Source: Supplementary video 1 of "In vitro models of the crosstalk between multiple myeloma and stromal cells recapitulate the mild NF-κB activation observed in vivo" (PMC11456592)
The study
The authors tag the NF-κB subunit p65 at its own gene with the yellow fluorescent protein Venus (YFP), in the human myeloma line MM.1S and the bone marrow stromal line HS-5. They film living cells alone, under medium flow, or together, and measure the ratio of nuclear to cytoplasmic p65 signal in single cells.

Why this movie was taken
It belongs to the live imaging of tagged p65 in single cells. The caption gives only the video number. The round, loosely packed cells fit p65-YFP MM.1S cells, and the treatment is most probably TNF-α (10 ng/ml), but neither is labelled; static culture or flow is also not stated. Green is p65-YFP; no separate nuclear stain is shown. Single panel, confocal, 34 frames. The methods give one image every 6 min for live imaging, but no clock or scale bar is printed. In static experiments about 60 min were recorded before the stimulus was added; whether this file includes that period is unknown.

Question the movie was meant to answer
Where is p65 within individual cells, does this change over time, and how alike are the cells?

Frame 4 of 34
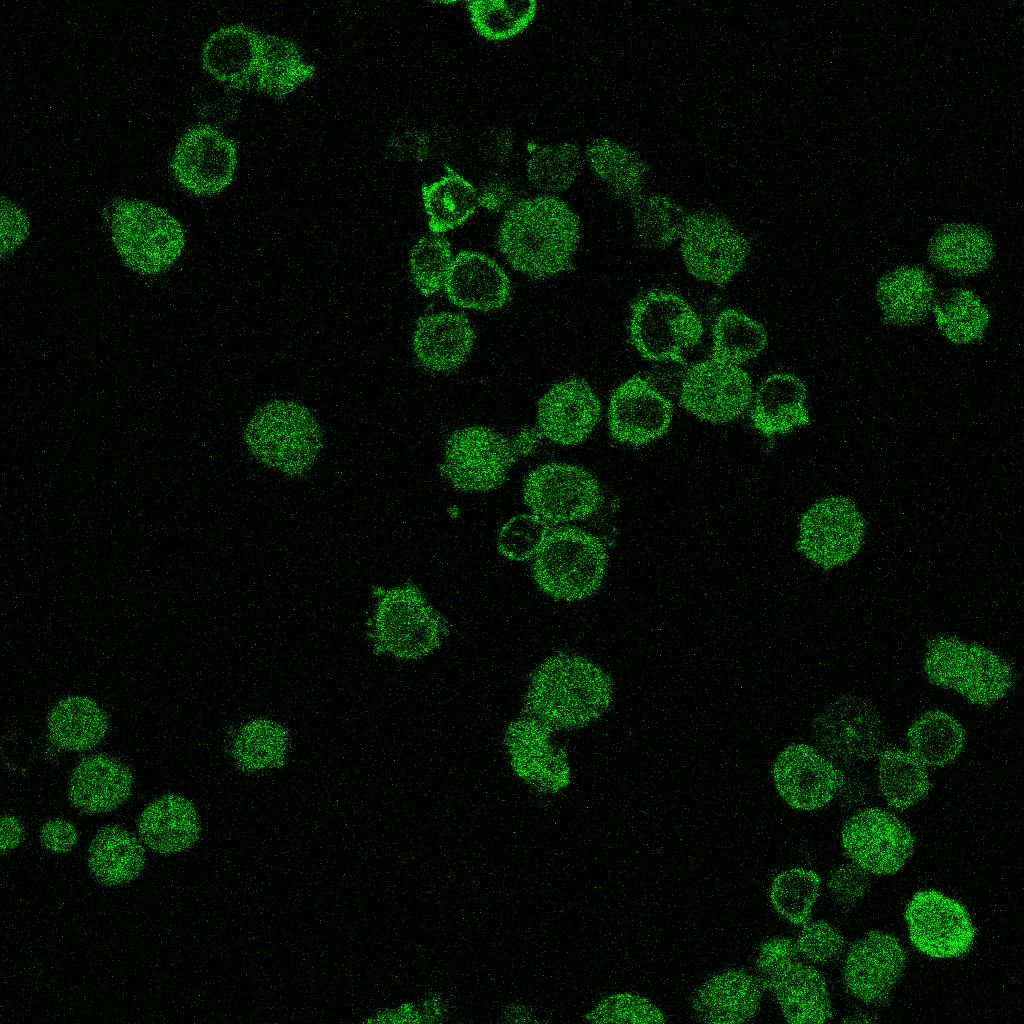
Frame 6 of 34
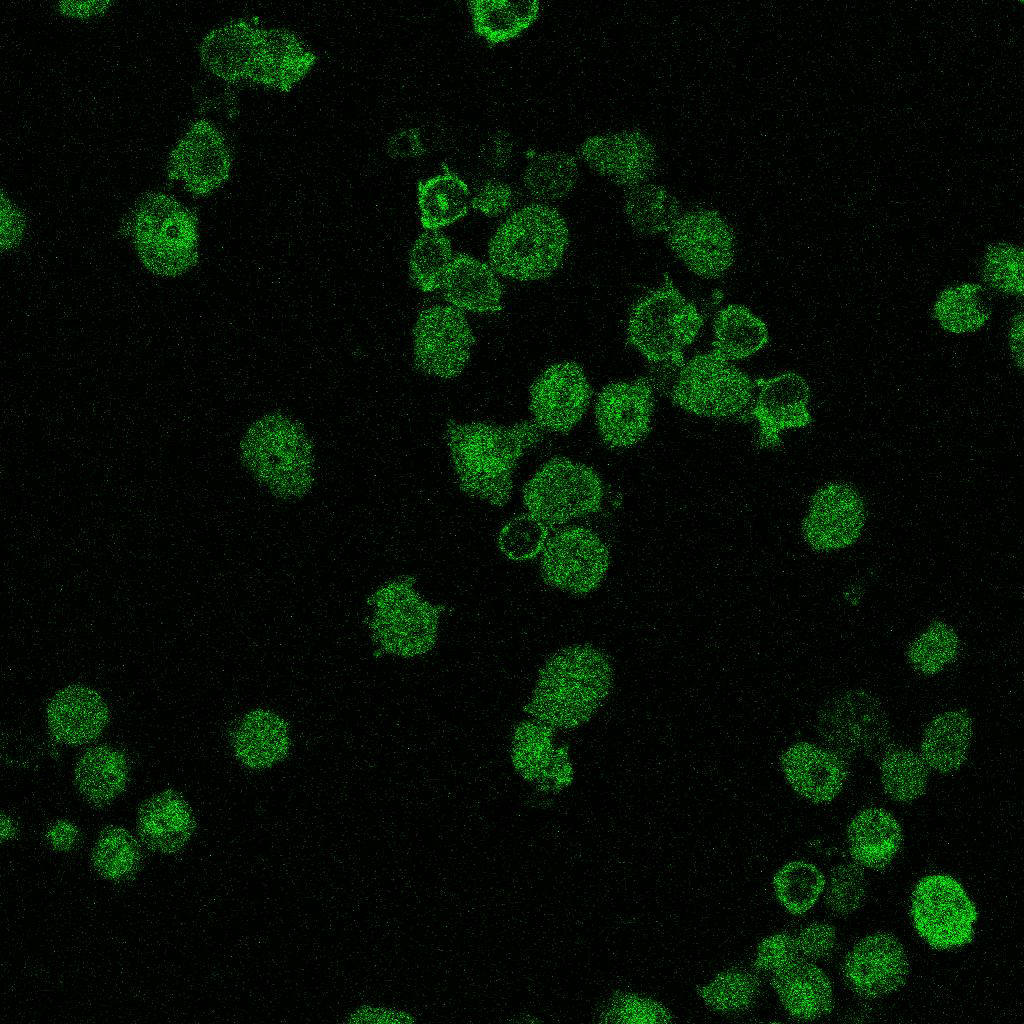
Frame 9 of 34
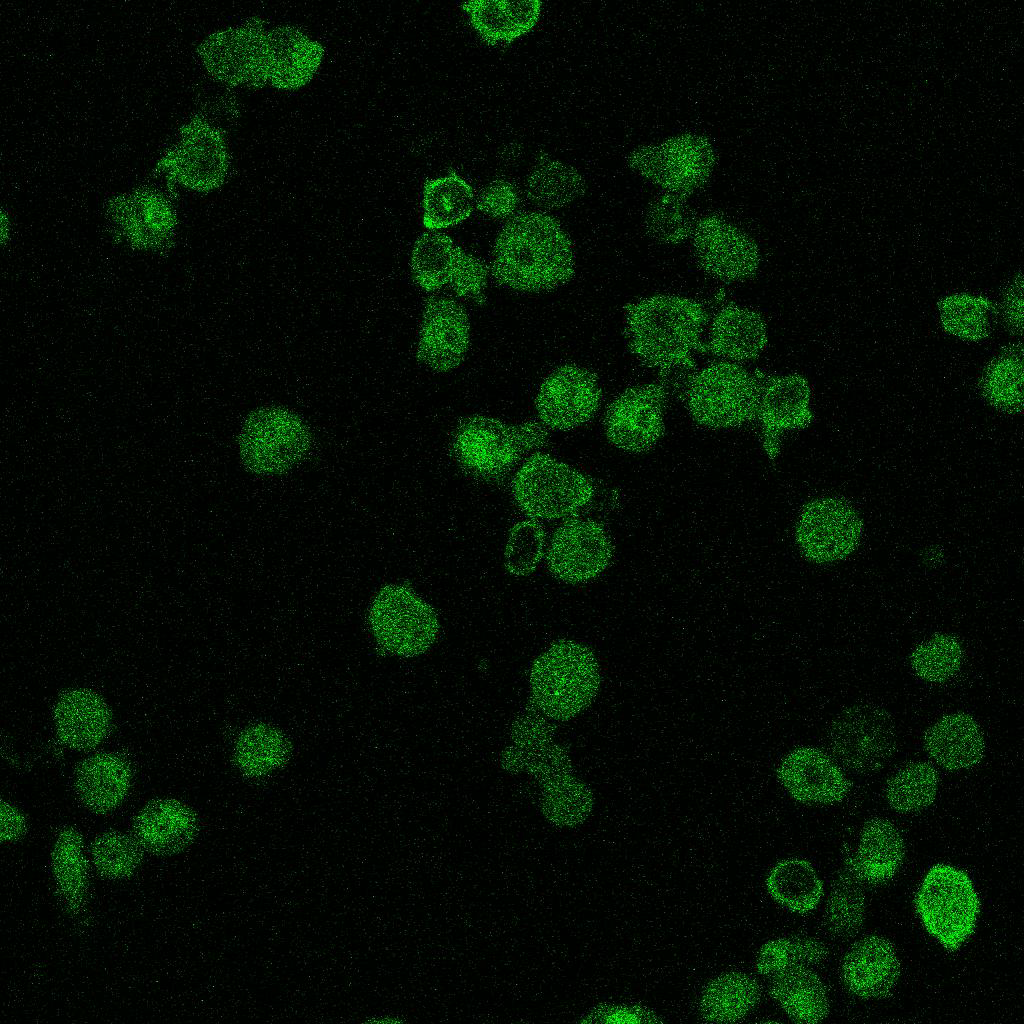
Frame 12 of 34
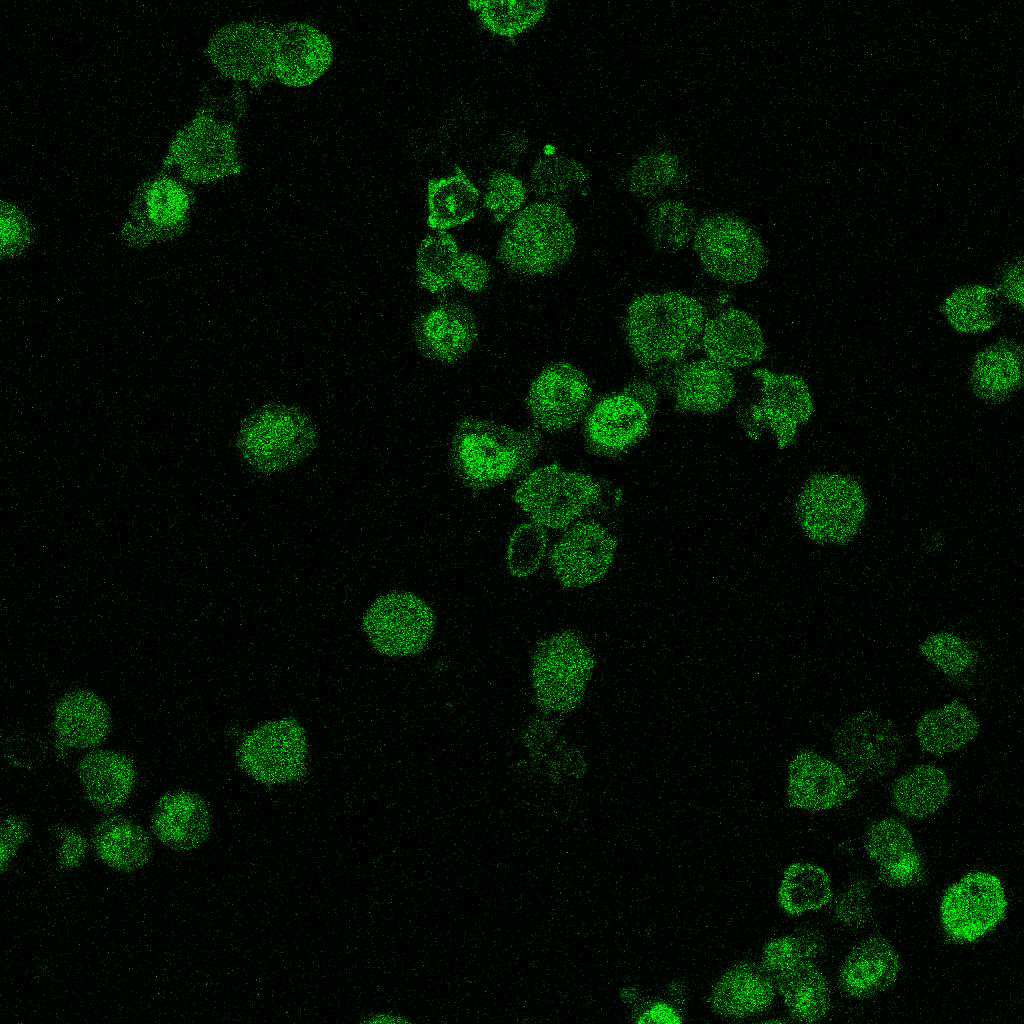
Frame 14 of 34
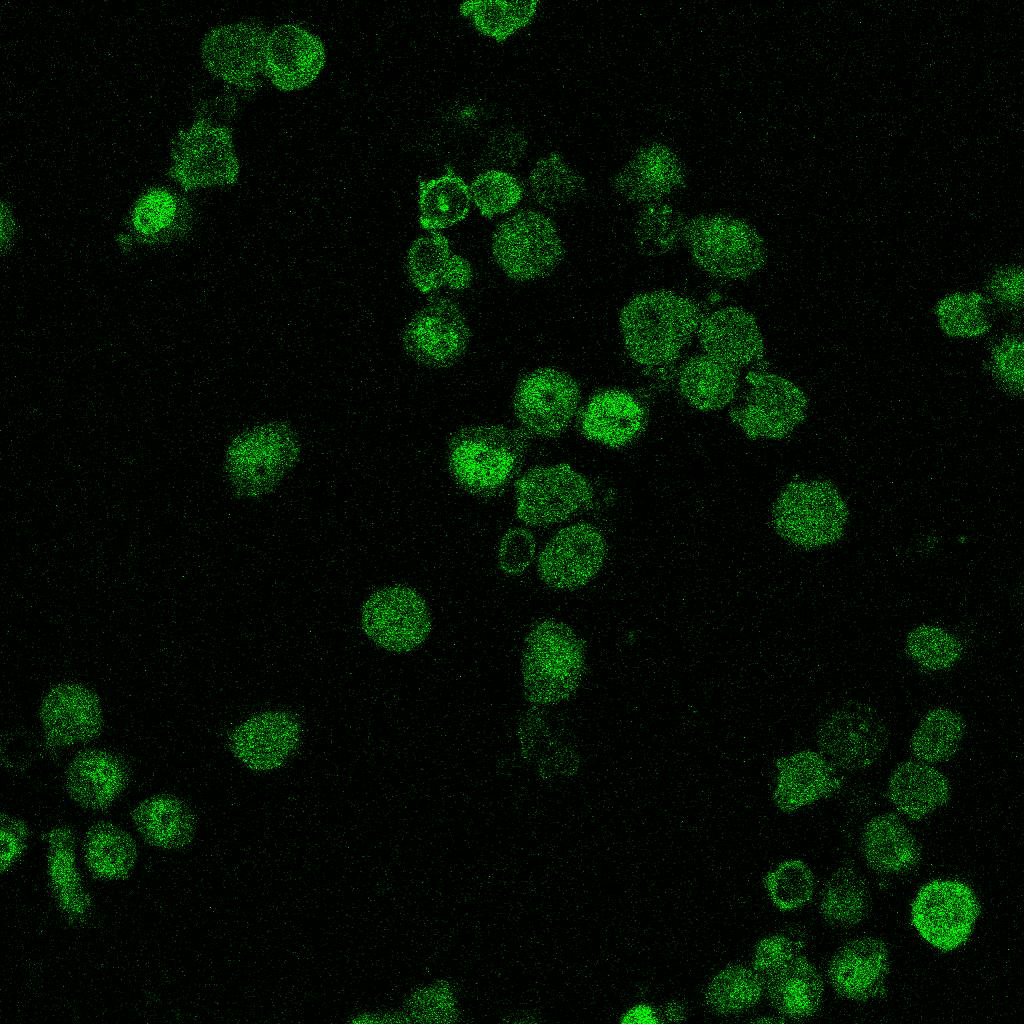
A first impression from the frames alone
Two-stage response: synchronous equalisation of p65, then staggered switching of single cells to a nucleus-concentrated state. Seen: most cells reach nucleus ≈ cytoplasm almost together at frame 4. Nuclear concentration above the cytoplasm then appears cell by cell: left trio cell about frames 8-9, right trio about 10-11, upper trio about 13-15, upper-right cell about 16-22, lower cell of the central-right cluster about 18-24. Many neighbours stay even to the end. A single import pulse followed by IκBα feedback would not predict new cells loading more than an hour (nominal) after entry. Inference: a second, cell-autonomous step may exist, such as falling export, rising DNA or partner retention, or loss of another IκB. The summary places overshoot mainly early; the late recruits are the notable part. Slice movement and cytoplasmic thinning are the main alternatives.

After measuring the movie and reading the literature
Myeloma cells load p65 into nuclei unevenly
In this one field, p65 entered the nuclei of 27 of 28 followed myeloma cells, mostly almost together, and 12 of the 28 then built up extra nuclear p65 at different times, a slow and uneven response that the source paper already plots.

What could not be tested comes first. There is one field, no nuclear marker, no z-stack and no untreated myeloma movie; the stimulus and clock are not printed. The other movie shows stromal cells with repeated images. No mechanism is therefore tested.

The observation holds. p65 starts outside the nucleus in most cells. The median inner/outer ratio rises from 0.57 at frame 3 to 1.07 at frame 4. Of 28 cells followed from frame 3, 27 equalised, at a median of frame 4 with stragglers to 9-11. Twelve of the 28 then built up a lasting nuclear excess with onsets at frames 5-19, and 16 never did. The first reader's cells fit in the main; the upper trio cell is only mildly loaded, and the lower cluster cell was judged by eye.

This is protein moving, not focus. At fixed frames 16-20, bright parts had risen and dim parts fallen in 11 of 12 loaders against 1 of 16 non-loaders, and the total stayed within 20% in 10 of 12. One loader (cell 27) does look like a plane change.

A separate second switch is possible but not shown. Onset is more spread than entry and unrelated to it, and a step fits better in 6 of 14 cells, one being only the entry step. Against it, the ratio at frames 5-8 predicts the later maximum (rho 0.82, n=37), and maxima are continuous. Against my own graded reading, that prediction vanishes within the 15 loaded cells (rho 0.04), and cell size may inflate it.

The paper already plots this. It calls TNF activation in MM.1S slow, heterogeneous and asynchronous. Fig. 2c shows a common first rise, then about half the cells turning strongly nuclear at different times, and Fig. 2f a wide spread of peak times. Fig. 1d, in fixed cells at 60 minutes, is more uniformly nuclear than this movie appears.

One side result is left. Several cells break into blebs, although the paper says MM.1S do not die upon stimulation. Cells with a ratio of at least 1.4 at frames 16-20 fragmented in 6 of 14 cases, against 4 of 31 others (p 0.049). This is weaker than my first hand-picked count of 9 of 15 against 1 of 15, and two doubtful even cells would weaken it further. The nuclear dye described in Methods can itself cause apoptosis under imaging. An untreated movie with a death marker, imaged identically, would settle whether high nuclear p65 marks dying cells.

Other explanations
1) Discrete cell-autonomous second step (falling export, retention, loss of another IκB). FOR: onset more spread than entry (SD 4.4 v 2.1 frames) and unrelated to it; step preferred in 5 of 14 cells beyond entry; early ratio silent within loaders. AGAINST: early ratio predicts who loads, maxima continuous; a high threshold on a slow ramp spreads onsets by itself. About 0.15. 2) Stress or pre-apoptotic condensation. FOR: loaded cells fragment more often (landmark frames 16-20, ratio >=1.4: 6 of 14 v 4 of 31, p 0.049); cells 6 and 25 fragment 6-8 frames after onset. AGAINST: cells 3 and 8 stay loaded 16-19 frames first; 6 of 15 loaded cells were intact at the end. About 0.12 as main cause. 3) Focus or slice movement. FOR: upper-left cell changes plane (frames 10, 26); cell 27 loses area and total. AGAINST: bright-up/dim-down in 11 of 12 loaders v 1 of 16 non-loaders at fixed frames; 3-Airy pinhole. About 0.05. 4) Paracrine recruitment, which the paper proposes: spatial order not tested here. About 0.03 as a separate cause.

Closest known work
Nearest: PMC11456592 (source, opened): same cells and probe, same common rise then asynchronous high ratios. Left as new: only the onset-spread numbers and the weak fragmentation association. PMC11524587 (opened passages): endogenous RELA-GFP in pancreatic cancer lines, sustained, non-oscillatory, heterogeneous; in MIA PaCa2 the 60-min level predicts later levels, like the early ratio here; rise is rapid, not staggered. PMC3942427 (opened passages): GFP-p65 fibroblasts, later peaks as high as the first, first response near-synchronous at 10 ng/ml; oscillatory. PMC10928192 (review, opened passages): heterogeneity in TNF response and fate; warns Hoechst imaging can cause apoptosis. PMC7734648 (opened passages): prolonged RelA dynamics protect L929 cells from TNF necroptosis, the opposite direction to the association here. PMC4608393: abstract only, digital NF-κB activation.

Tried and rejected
Narrowed: my first fate count (9 of 15 loaded v 1 of about 15 even, p 0.005) used hand-picked cells and loading at any time; the landmark count over all 45 tracks covering frames 16-20 is weaker: 7/16 v 3/29 (p 0.021) at 1.3, 6/14 v 4/31 (p 0.049) at 1.4, 6/12 v 4/33 (p 0.013) at 1.5. Cell 41 was already breaking up near frame 20 and 35 shrinks by about 30; neither was in the fragment list, and some tracks (32, 33, 31, 38) drift between neighbours. Rejected as whole cause: focus, bleaching. Entry time as predictor of onset (rho 0.19), frame-3 ratio (rho -0.20), mean intensity (rho 0.05-0.41) as predictors of loading. Long gap at frames 3-4: cell displacement is about 5 px as elsewhere, so not evident, not excluded. Movie 2 as replicate. Numerical decoding of Fig. 2c: figure file not in sandbox.

